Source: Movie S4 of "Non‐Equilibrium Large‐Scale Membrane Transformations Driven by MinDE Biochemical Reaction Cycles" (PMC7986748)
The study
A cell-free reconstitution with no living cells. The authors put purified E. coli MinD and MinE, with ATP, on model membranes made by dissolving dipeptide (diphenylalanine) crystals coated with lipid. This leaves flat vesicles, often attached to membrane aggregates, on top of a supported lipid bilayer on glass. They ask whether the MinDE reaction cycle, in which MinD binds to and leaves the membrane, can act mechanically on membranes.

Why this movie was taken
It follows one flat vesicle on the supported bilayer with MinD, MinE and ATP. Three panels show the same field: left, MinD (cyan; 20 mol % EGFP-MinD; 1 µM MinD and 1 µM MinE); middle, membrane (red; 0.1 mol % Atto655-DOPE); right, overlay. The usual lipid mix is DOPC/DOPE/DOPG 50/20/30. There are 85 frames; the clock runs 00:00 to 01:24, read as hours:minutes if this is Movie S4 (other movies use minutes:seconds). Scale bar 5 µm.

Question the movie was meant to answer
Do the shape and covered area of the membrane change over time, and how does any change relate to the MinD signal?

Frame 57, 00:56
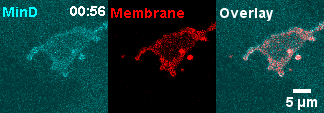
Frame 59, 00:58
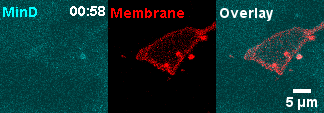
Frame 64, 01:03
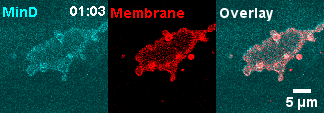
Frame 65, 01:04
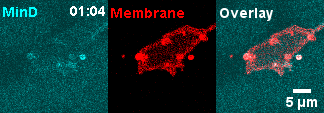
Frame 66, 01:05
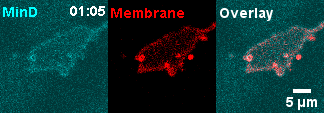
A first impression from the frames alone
Extend, hold, fill: arm tips stay put and become new corners, so an oscillation is turned into net area gain. Seen: the left arm tip stays within about 1 µm from frame 53, and by frame 59 membrane fills the gap between it and the lower corner. The lower arm does the same at frames 74-75, and the spread footprint ends about four times its early size. Inference: MinD loading may favour thin curved arms that find new adhesion sites, and release lets the membrane flatten behind them, a ratchet running on a cyclic ATPase. Not demonstrated: filling sometimes occurs with MinD present (frames 62, 80-81), and protein-free vesicles in this study also spread unaided.

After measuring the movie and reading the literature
A few held membrane arms become sheet corners
On one membrane patch driven by a bacterial protein cycle, 8 of 22 thin arms were later overtaken by the growing sheet (about 3 expected by chance), but the cyclic gain is already in the paper, only one arm was both held for several frames and overtaken, and a held arm also fills in without protein.

Untested first: no matched vesicle without protein, with MinD alone or with ATP-gamma-S is available, and the movie samples about once a minute while a cycle lasts about 40 s. The cause of any gain therefore cannot be shown here.

A flat lipid vesicle on a supported bilayer grows 4.1-4.7 fold while MinD binds and leaves. The first reader proposed that arms extend, hold and are filled behind.

Two of the three named cases stand. The left tip stays within about 1 µm in frames 53-71, and the bay beneath fills between 58 and 59 as MinD falls. The lower-left arm at 74 becomes a corner by 75. The third, the lower arm, holds at 79-82 with some filling, then lengthens and is still thin at the end.

Is this the rule? I linked detections into arms. Of 22 that could be scored, 8 tips were later covered by sheet, against 2.8 expected for points equally far out (p=0.0009). So arms do mark likelier ground. But 14 were not covered, 5 vanished, and only 1 was both held over several sightings and covered. The coverings came with MinD falling in 4 and rising in 4, which does not support filling specifically on release.

Whole-vesicle shape is linked to MinD phase. From frame 35, MinD rise extends outer reach without area, and MinD fall adds area without reach (17 steps each). This relation survives brightness adjustment at four thresholds. Area alone does not track phase after frame 35, and large gains also occur with rising or steady MinD.

Filling behind a held tip is not peculiar to MinDE. In the protein-free movie a tip stays fixed for about 290 s before its flanks flatten. Protein-free spreading is also faster, then stops; it is a different, osmotic stage. In one active movie, rim fingers cycle every 47 s while the measured edge does not advance; in another, at 10% DOPG by its content, I saw no arms.

The source paper already reports the essential point: rim tubules that briefly lower area, larger area after retraction, and adhesion arresting the expanded membrane. Figure 2e-f plots it at 2 s. Figures 3b, S5, S6 and S8 were also viewed; none tracks arms.

One caution: the Figure 2d panel labelled 59 min 51 s matches the movie's final frames, clocked 01:23-01:24.

I commit to the authors' adhesion-assisted ratchet at about 60%. What remains new is a small count of arm fates on one vesicle.

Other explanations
A) Passive pinning and wetting, with any arm serving as a template; MinDE supplies agitation at most (about 28%). FOR: in protein-free Movie S3 a tip stays at (102-104, 28-30) for about 290 s while width lower down goes from 5 to 39 px; protein-free spreading is faster, 1.21 v 0.24 µm2/s means in the paper, and the S5i curve rises from about 50 to 275 µm2, literally meeting one refuter the first reader set. AGAINST: that is the osmotic stage, the curve then goes flat, and the S3 arm appears left by a dissolving crystal; MinD-ATP aggregates did not spread until MinE came (Fig. 3b). B) Whole-edge outgrowth from the reservoir, arms incidental (about 9%). FOR: 14 of 22 tips uncovered; gains at 80->81 and 38->39 without MinD change. AGAINST: 8 covered v 2.8 expected. C) Focus, brightness or segmentation artefact (about 3%). FOR: brightness varies widely, twelve frames fail, threshold 0.45 gives different largest steps. AGAINST: steady bead, adjusted test holds, arms visible by eye.

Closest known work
Nearest: PMC7986748 (opened, source): same vesicle and same tubule-plus-adhesion ratchet; what is left is only the arm-by-arm fate (8 of 22 covered, 1 held and covered). PMC6823393 (opened by keyword passages): Min oscillations reversibly deform liposomes; no substrate arms or net area gain in the passages read. PMC5102442 (opened by keyword passages): stacked bilayers spread from a reservoir and are pinned by Ca2+ bridging; makes pinning ordinary, but concerns rupture and has no protein. PMC4167701 (not opened, seen): filopodia shaft adhesions with lamellipodium cycles; a living-cell analogy only.

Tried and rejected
Fixed threshold failed on dim frames. Raw tip detections (88, 28% covered v 8%) repeat the same arms and include rim spots near the right side, so they were replaced by 22 linked arms. Net gain only in release steps: rejected (63->64, 80->81; 4 of 8 coverings with MinD rising). Coverage within one frame: 2% of detections v 0%, so immediate filling is not typical. Area alone v MinD after frame 35: not significant. Movie S5 lobe as a second active case: fingers r=0.41 with MinD, area r=-0.30, left edge 13.0 to 15.7 px (slightly back), yet lobe area +4.5%, so only the left edge counts against. My first report did not identify Movie S6: it is the folder other1, now viewed. Duplicates and drift excluded.

